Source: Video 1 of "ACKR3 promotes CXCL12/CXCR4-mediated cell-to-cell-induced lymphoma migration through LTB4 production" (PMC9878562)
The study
The authors ask how the atypical chemokine receptor ACKR3 influences migration of human diffuse large B-cell lymphoma VAL cells towards the chemokine CXCL12, using wild-type cells (VAL-wt) and cells with ACKR3 deleted (VAL-ko), alone or mixed.

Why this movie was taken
It belongs to the 3D migration assays, in which a mixture of VAL-wt and VAL-ko is embedded in collagen in a chemotaxis slide, with CXCL12 added to one side reservoir; the gradient direction in this view is not stated. VAL-ko express CFP (cyan). Magenta is not explained; cells with magenta but no cyan are presumably VAL-wt, while cyan cells also have a magenta or white centre. Thin lines are computed tracks, already drawn at the start. Numbered red circles mark cells or positions chosen by the authors. Single panel; printed clock about 0:06 to 4:26 (h:min), apparently 2 min per frame. Scale bar 30 µm.

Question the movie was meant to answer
How do individual VAL-ko and VAL-wt cells move over time, and is there any relation between their paths?

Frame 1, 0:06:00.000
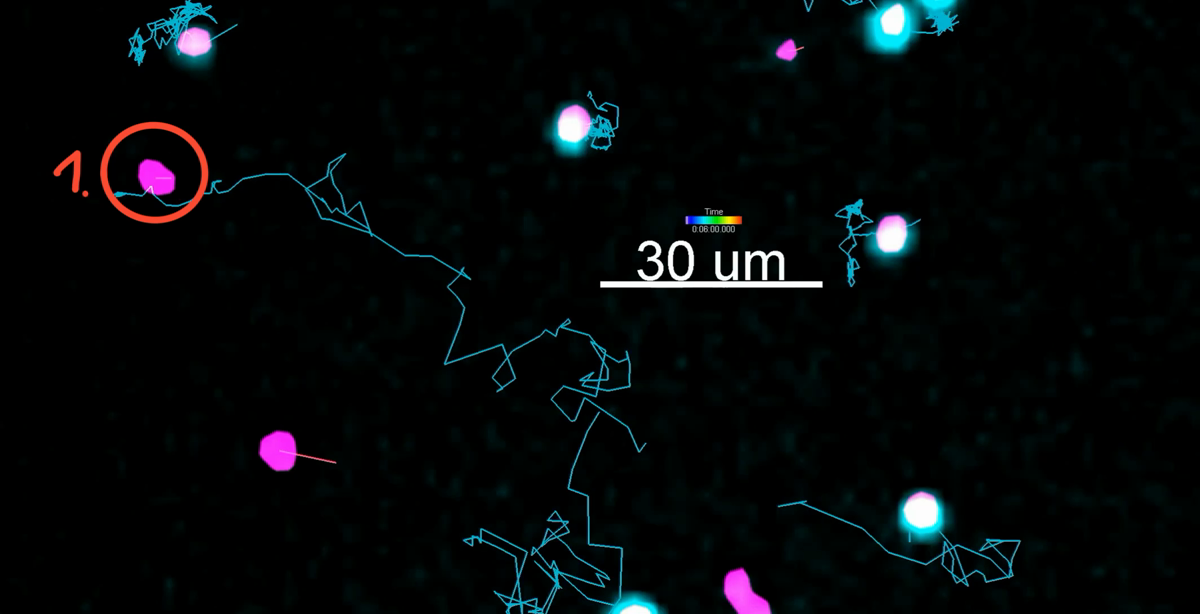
Human lymphoma B cells are suspended in a collagen network, where they must squeeze between fibres, with CXCL12 supplied from one side. In lymphocytes generally, CXCL12 acts through CXCR4 and Gi signalling to polarise actin and myosin and drive amoeboid crawling. ACKR3 also binds CXCL12 but is known mainly as a scavenger: it internalises the chemokine and so can sharpen or reshape the local gradient. VAL-ko cells should lack that uptake, while VAL-wt neighbours can still remove CXCL12, though unevenly: in earlier work only about 15% of cultured VAL cells carried ACKR3 on the surface, whereas all carried similar CXCR4 [PMC5689594]. The mixture therefore tests whether one genotype's movement relates to the other's, whether through altered chemokine, contact or remodelled matrix.

At six minutes the cells are sparse, mostly separated by tens of micrometres. CFP identifies several rounded VAL-ko cells; the CFP-negative cells, presumably VAL-wt, are mostly compact too. A long, waisted profile at the lower edge could be one stretched cell or two abutting cells. Circled cell 1, a presumed VAL-wt cell, lies within about 2 µm of a long precomputed track, near one of its ends; that track is drawn like those beside the VAL-ko cells, several of which are tightly tangled, suggesting local wandering. These paths were computed from the whole recording, so no migration, direction or following can be inferred yet.

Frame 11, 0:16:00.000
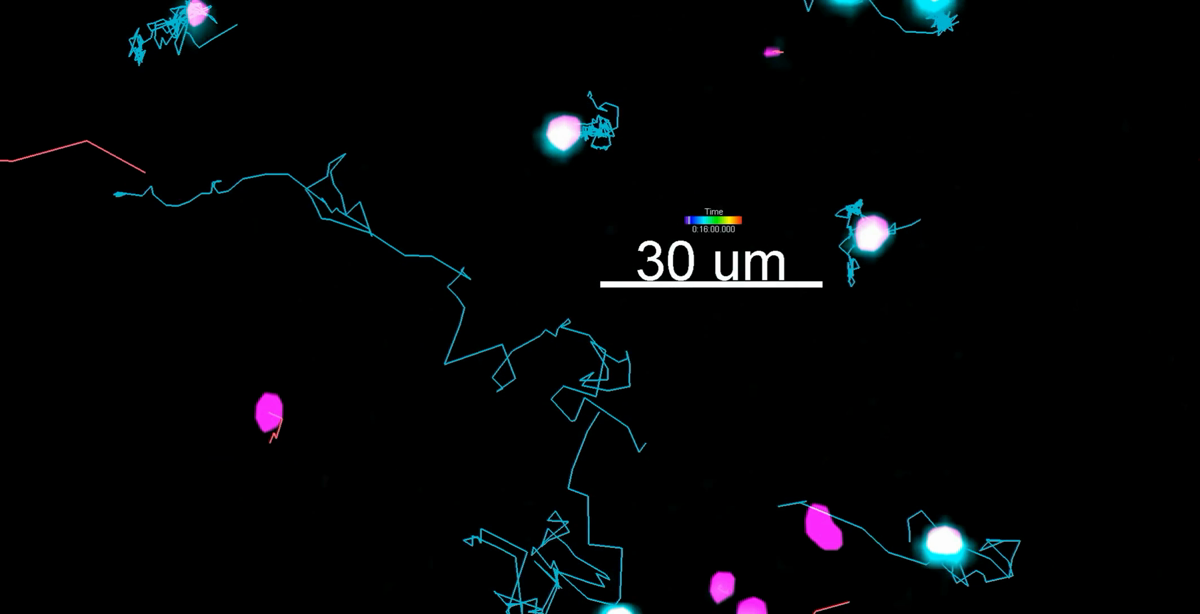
Cell 1, a presumed VAL-wt cell, is crawling fast and persistently and vacates the place the authors circled. It covers roughly 20 µm between 6 and 12 minutes with only a modest turn, peaking near 5 µm/min, and is out of view by 14 minutes. That is the pace of amoeboid crawling, probably a stable actin-rich front with a myosin-contracted rear. Its own trail leads away from the long drawn track, whose near end now has no cell on it, of either genotype.

Persistence differs more than the ability to move. The lower-right VAL-ko cell travels about 12 µm by 10 minutes, then reverses, ending about 5 µm from its start, while most other VAL-ko cells shift only a few micrometres. The lower-left presumed VAL-wt cell is slow too, so genotype alone does not explain speed here. Another presumed VAL-wt cell enters from the lower edge and, elongated, now lies on that lower-right VAL-ko cell's drawn path, a spatial overlap that does not yet show following.

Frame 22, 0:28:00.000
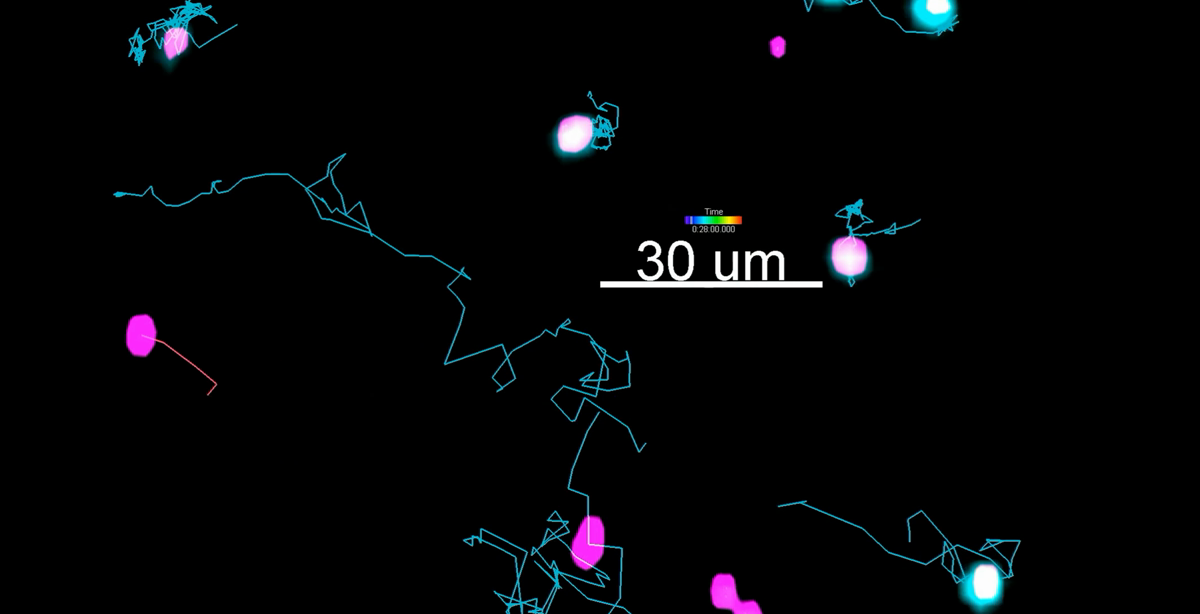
Cell 2, the presumed VAL-wt cell that was slow earlier, now moves persistently. It covers about 20 µm by 28 minutes, on a trail leading broadly the same way as cell 1's. Slow and running phases can therefore alternate within one cell, probably as actin-rich protrusion and rear contraction align into a stable front-rear axis. Two similar headings fit a shared CXCL12 cue but cannot prove it.

Another cell without visible CFP appears mid-field at 18 minutes and crawls about 18 µm toward the lower edge, on a different heading. It changes between elongated and compact, as expected of amoeboid squeezing. It sits exactly on a drawn path, starting at one end and reaching its corners in order, so it is probably that path's own tracked cell rather than a follower. Calling all such paths VAL-ko tracks, as I did before, was therefore unsafe, unless this cell's CFP is just dim.

Clearly CFP-positive VAL-ko cells shift only about 2–8 µm. The elongated cell overlapping the lower-right path vanishes by 18 minutes, perhaps leaving the imaged depth; following remains unshown.

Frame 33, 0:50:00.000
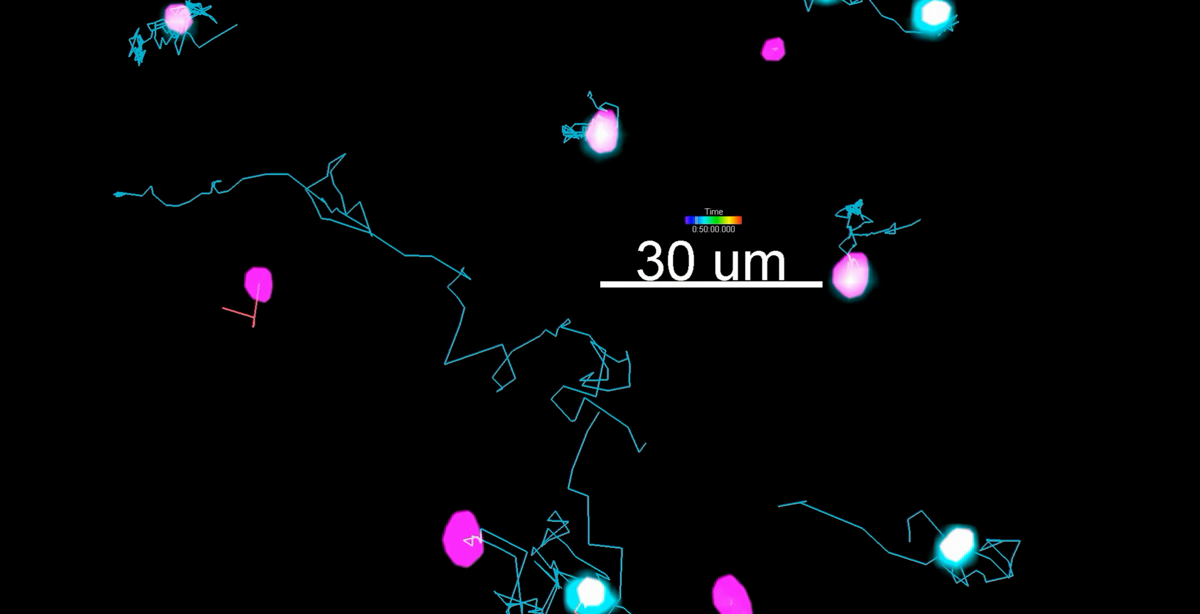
Cell 2, the presumed VAL-wt cell, keeps its motility but loses its heading. It turns around between 32 and 36 minutes, retraces its run and ends about 17 µm back across the field at 50 minutes, after further sharp turns. Its front has probably re-formed on another side, as amoeboid cells do when fibres block them or guidance is weak. This weakens my earlier suggestion that cells 1 and 2 shared a CXCL12-guided direction.

The CFP-negative cell that ran to the lower edge sits beside an entering VAL-ko cell at 32 minutes. It then leaves, reaching about 18 µm away by 50 minutes, still matching the drawn path's corners. The VAL-ko cell shifts several micrometres the same way, onto ground the other cell had just crossed. Contact or a secreted cue could draw it there, but so could chance wandering.

The lower-right VAL-ko cell is motile but not persistent: it steps back and forth, briefly elongating at 42 minutes. Other VAL-ko cells shift only a few micrometres.

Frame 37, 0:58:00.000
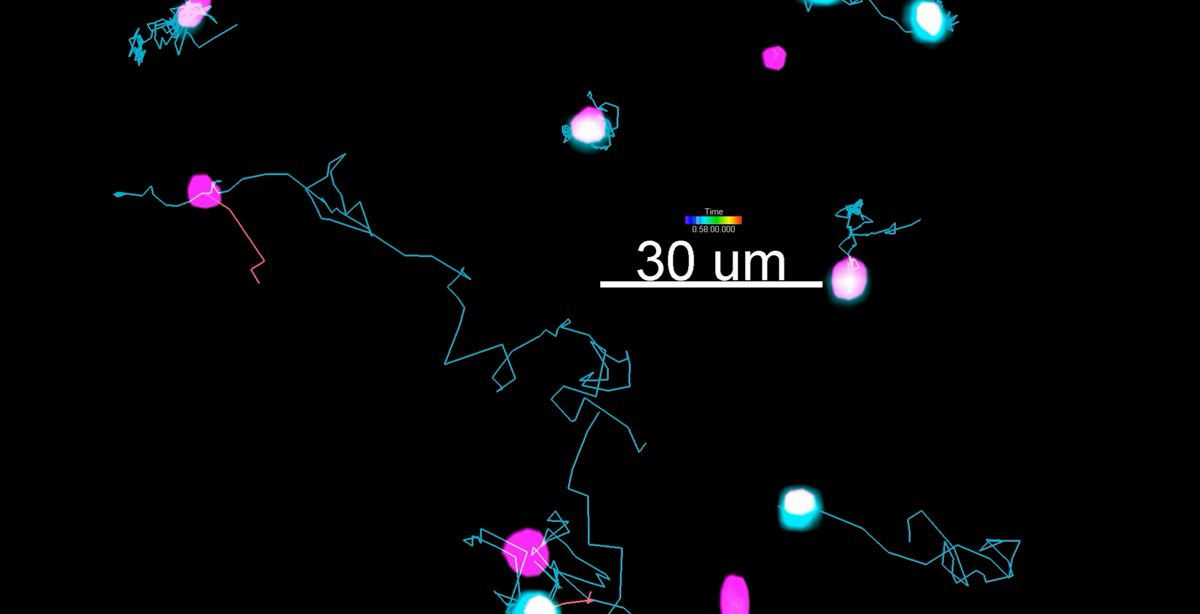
ACKR3 loss does not prevent fast crawling: the lower-right VAL-ko cell breaks out of its back-and-forth wandering and runs about 22 µm in eight minutes, with one initial turn and then a steady heading. It covers about 5 µm per step until 56 minutes, then 9 µm in the last two. Actin protrusion and rear contraction have probably settled onto one stable axis. My earlier description of this cell as non-persistent therefore fits only its earlier phase.

Presumed VAL-wt cell 2 changes similarly, hesitating until 54 minutes and then running about 12 µm. It reaches the long drawn path and comes within about 7 µm of the place cell 1 held at the start, some 45 minutes after cell 1 left. This is the first sign that cells may converge on one place, between two presumed VAL-wt cells; a residual cue, an open collagen passage or chance could explain it. No VAL-ko cell is there.

At the lower edge, the CFP-negative cell turns back as the VAL-ko cell moves toward it; their centres close from about 18 to 8 µm, near contact. Mutual attraction, a shared passage through the collagen or chance could explain this. A trail drawn like cell 2's now ends on that VAL-ko cell, so trail style may not identify genotype.

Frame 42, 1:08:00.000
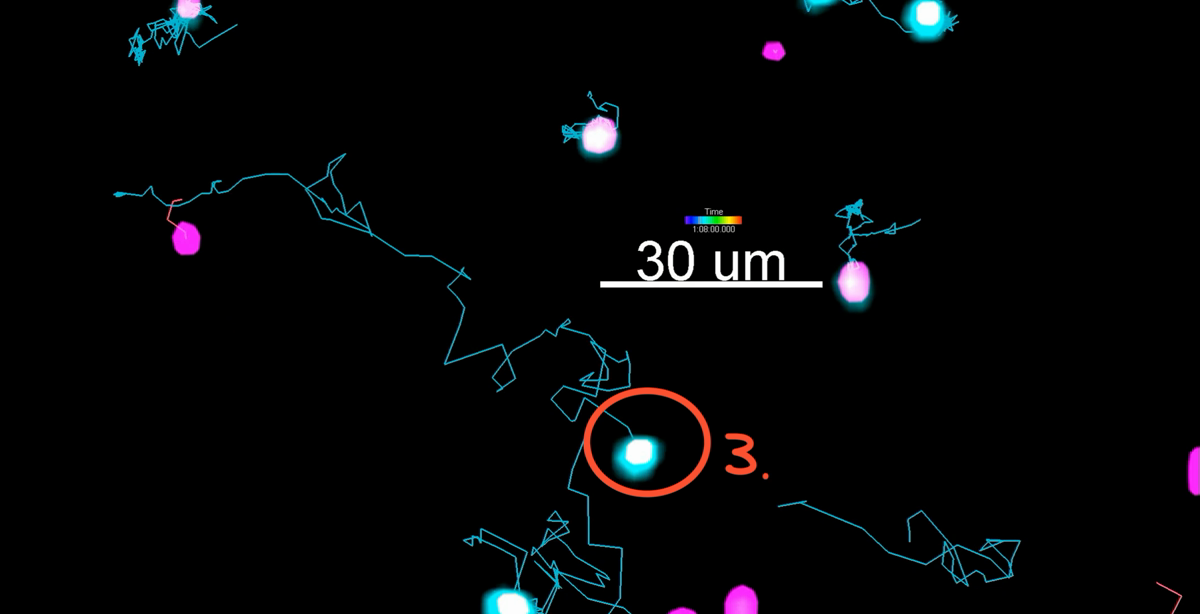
The VAL-ko cell that had just begun running, now circled as 3, moves in bursts. It hesitates until 1:02, stepping a few micrometres forward and back, then covers about 23 µm in four minutes and almost stops. A peak of about 6 µm/min without ACKR3 suggests an intact protrusion and contraction machinery, probably repolarised after each pause.

Its first drawn track ends where it hesitated, and it now rests at one end of the long path. The two tracks are therefore probably one cell's, split when tracking lost it during the fast run. If so, the far end of that path, where cell 1 began, is ground this VAL-ko cell has not yet visited, which makes later convergence testable.

Presumed VAL-wt cell 2 is already there: it moves along the path to within about 4 µm of cell 1's starting place by 1:02, then turns off and ends about 9 µm from it. It has reached the vacated place but not settled.

At the lower edge, the CFP-negative cell apparently moves off past its VAL-ko neighbour, which shifts about 4 µm the opposite way. This weakens the mutual attraction I proposed.

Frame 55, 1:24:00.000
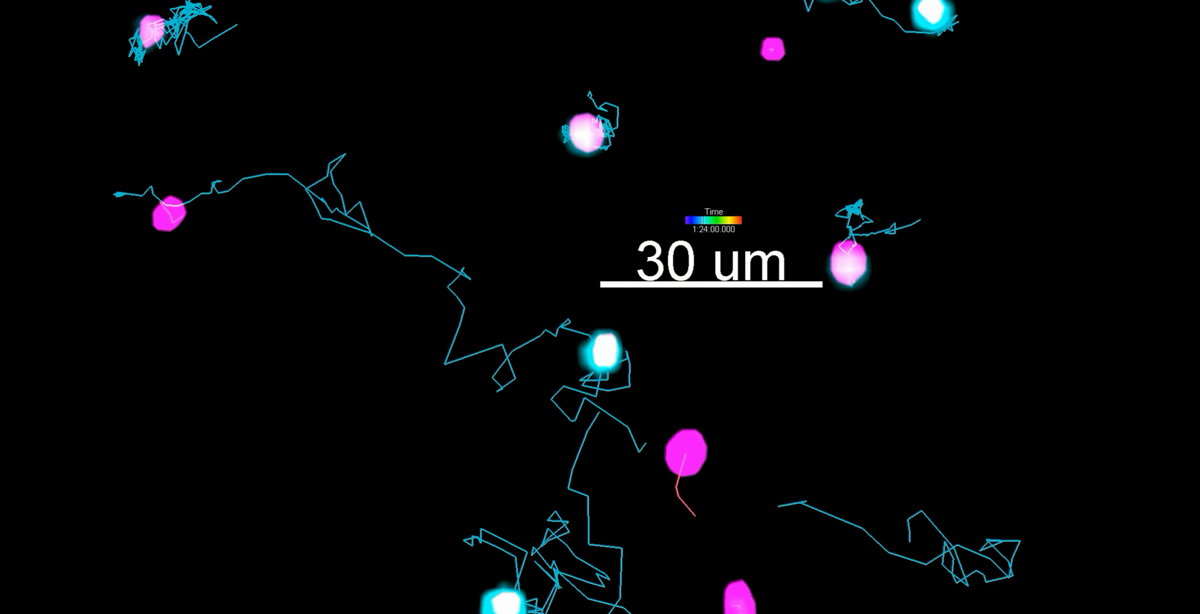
The long path now proves to be VAL-ko cell 3's own track: the cell leaves its resting place and meets the path's successive bends in order. It covers about 10 µm by 1:12, then slows to roughly 4–5 µm per four minutes while looping. It speeds up again by 1:24 on a new heading, ending about 14 µm from its start. Lymphocytes often alternate straight runs with turns like this, probably as the actin front collapses and re-forms elsewhere.

A presumed VAL-wt cell enters from the lower edge and crawls about 20 µm in 12 minutes, fastest at first. It stops about 6 µm from where cell 3 rested at 1:08, and the gap between the two cells closes from about 30 to 18 µm. It came by a different route, so attraction, a shared cue or coincidence all remain possible.

Cell 2 turns back to the place cell 1 left, coming within about 3 µm of it at 1:22 and staying about 5 µm away at 1:24. A second presumed VAL-wt cell thus occupies that end of cell 3's path before cell 3 arrives.

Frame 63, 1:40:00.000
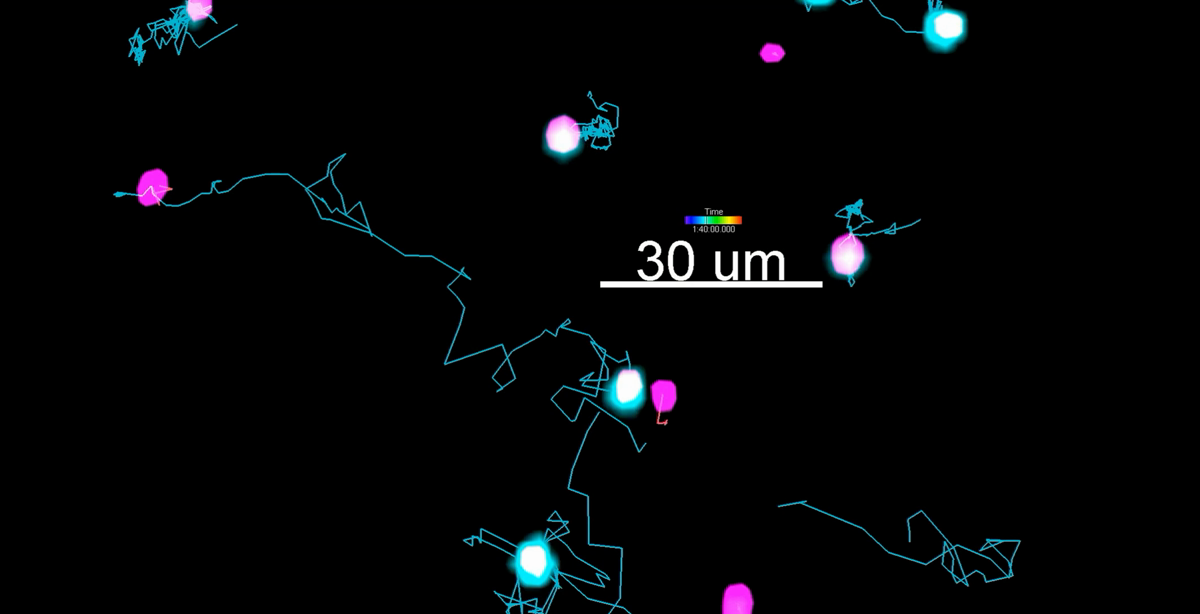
VAL-ko cell 3 and the presumed VAL-wt cell that entered from below now converge almost to contact, and both contribute. They close from about 18 to 10 µm between 1:26 and 1:30, each crawling roughly 5–6 µm, drift slightly apart until 1:34, then close to about 5 µm between centres by 1:40. With short steps and turns between, each cell is probably re-forming its actin front repeatedly. A shared gap in the collagen, contact by fine protrusions or a local soluble cue could bring them together; so could chance, as the lower-edge pair came close and parted. Mutual approach is not following, and it shows no effect of ACKR3. The VAL-wt cell's profile shrinks, from squeezing or a change in depth.

Cell 2 stays motile but confined to cell 1's former place: it steps about 2 µm at a time yet remains within roughly 1–5 µm of where cell 1 began, on the far end of cell 3's track, which cell 3 has still not reached. Its front probably keeps re-forming without gaining a lasting direction. The lower VAL-ko cell wanders back and forth, while the VAL-ko cell farthest from it, near the opposite edge, moves about 7 µm toward that edge, so ACKR3-deficient cells remain variable.

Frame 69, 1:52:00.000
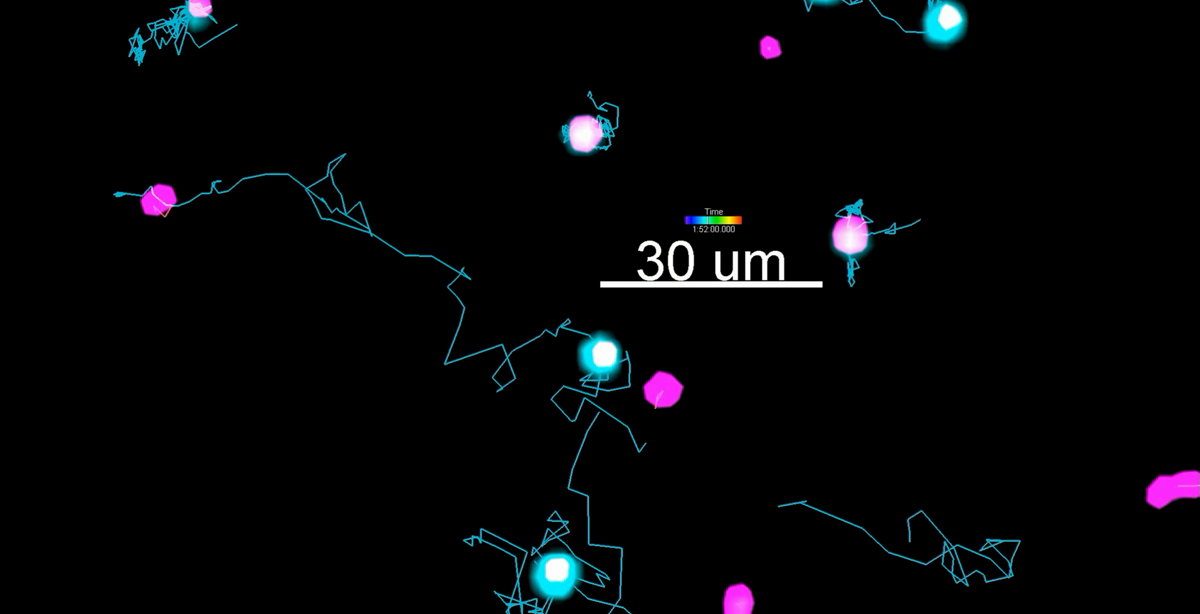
Cell 3 (VAL-ko) and its presumed VAL-wt neighbour stay close for about ten minutes, then begin to separate. Their centres remain roughly 5–7 µm apart until 1:50 and reach about 9 µm by 1:52. The VAL-ko cell makes most of the net displacement, about 5 µm along its future path, while the VAL-wt cell ends within 1 µm of its starting place and has not followed. Cell 3's CFP-filled body bulges briefly at 1:44, to one side rather than at its neighbour, probably a trial protrusion. Brief adhesion or a shared collagen gap could hold such a pair, but chance slowing remains possible. The VAL-wt cell's profile is larger again by 1:42, so its earlier shrinkage was reversible.

The lower VAL-ko cell elongates, moves about 6 µm toward the edge and returns, again motile without persistence. Cell 2 still hovers on ground cell 3 has not reached. An elongated presumed VAL-wt cell enters at 1:52, probably polarised, but its course is not yet visible.

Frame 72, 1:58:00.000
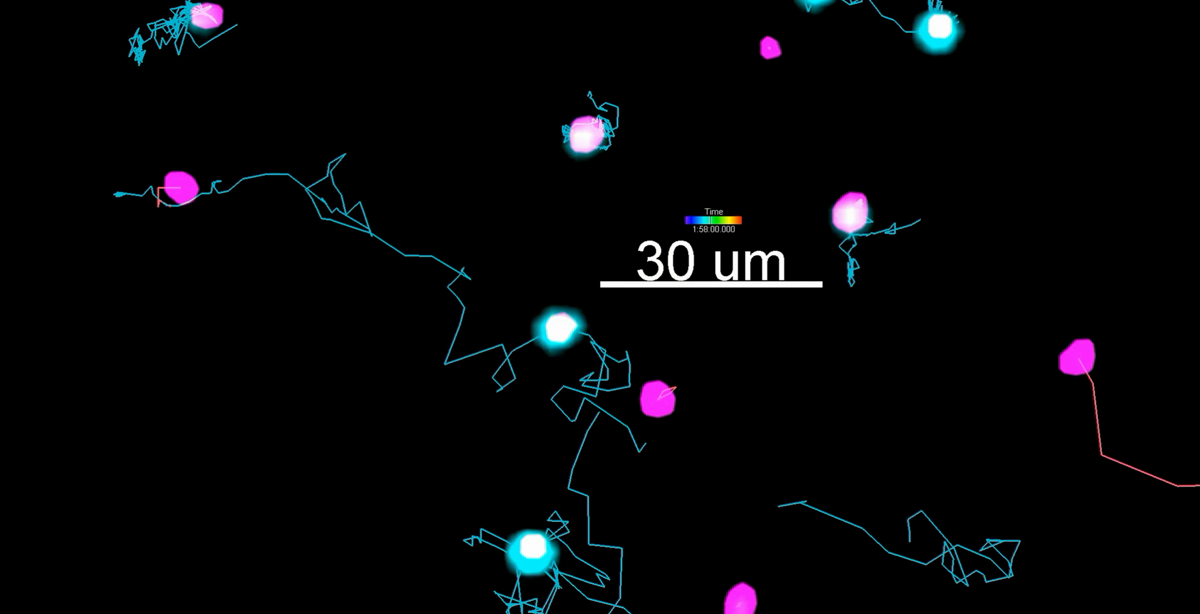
A presumed VAL-wt cell shows the strongest polarity here. The elongated cell that entered at 1:52 covers about 10 µm in each of the next two steps, turning sharply at 1:54, then slows to about 4 µm and rounds up by 1:58. Its long axis swings onto the new heading, so the actin front probably steered or re-formed while the rear kept contracting; a collagen fibre could also have deflected it. The rounding fits a loss of polarity as it slows.

VAL-ko cell 3 leaves its presumed VAL-wt neighbour, stepping about 3 µm, pausing, then moving about 4 µm along its path. The neighbour only jitters, so the gap widens from about 9 to 16 µm. Their encounter was therefore transient, without lasting adhesion or following.

Cell 2 steps about 3 µm back along the far stretch of that path, toward cell 3's side, though the two remain over 50 µm apart. The lower VAL-ko cell moves about 5 µm inward, still wandering.

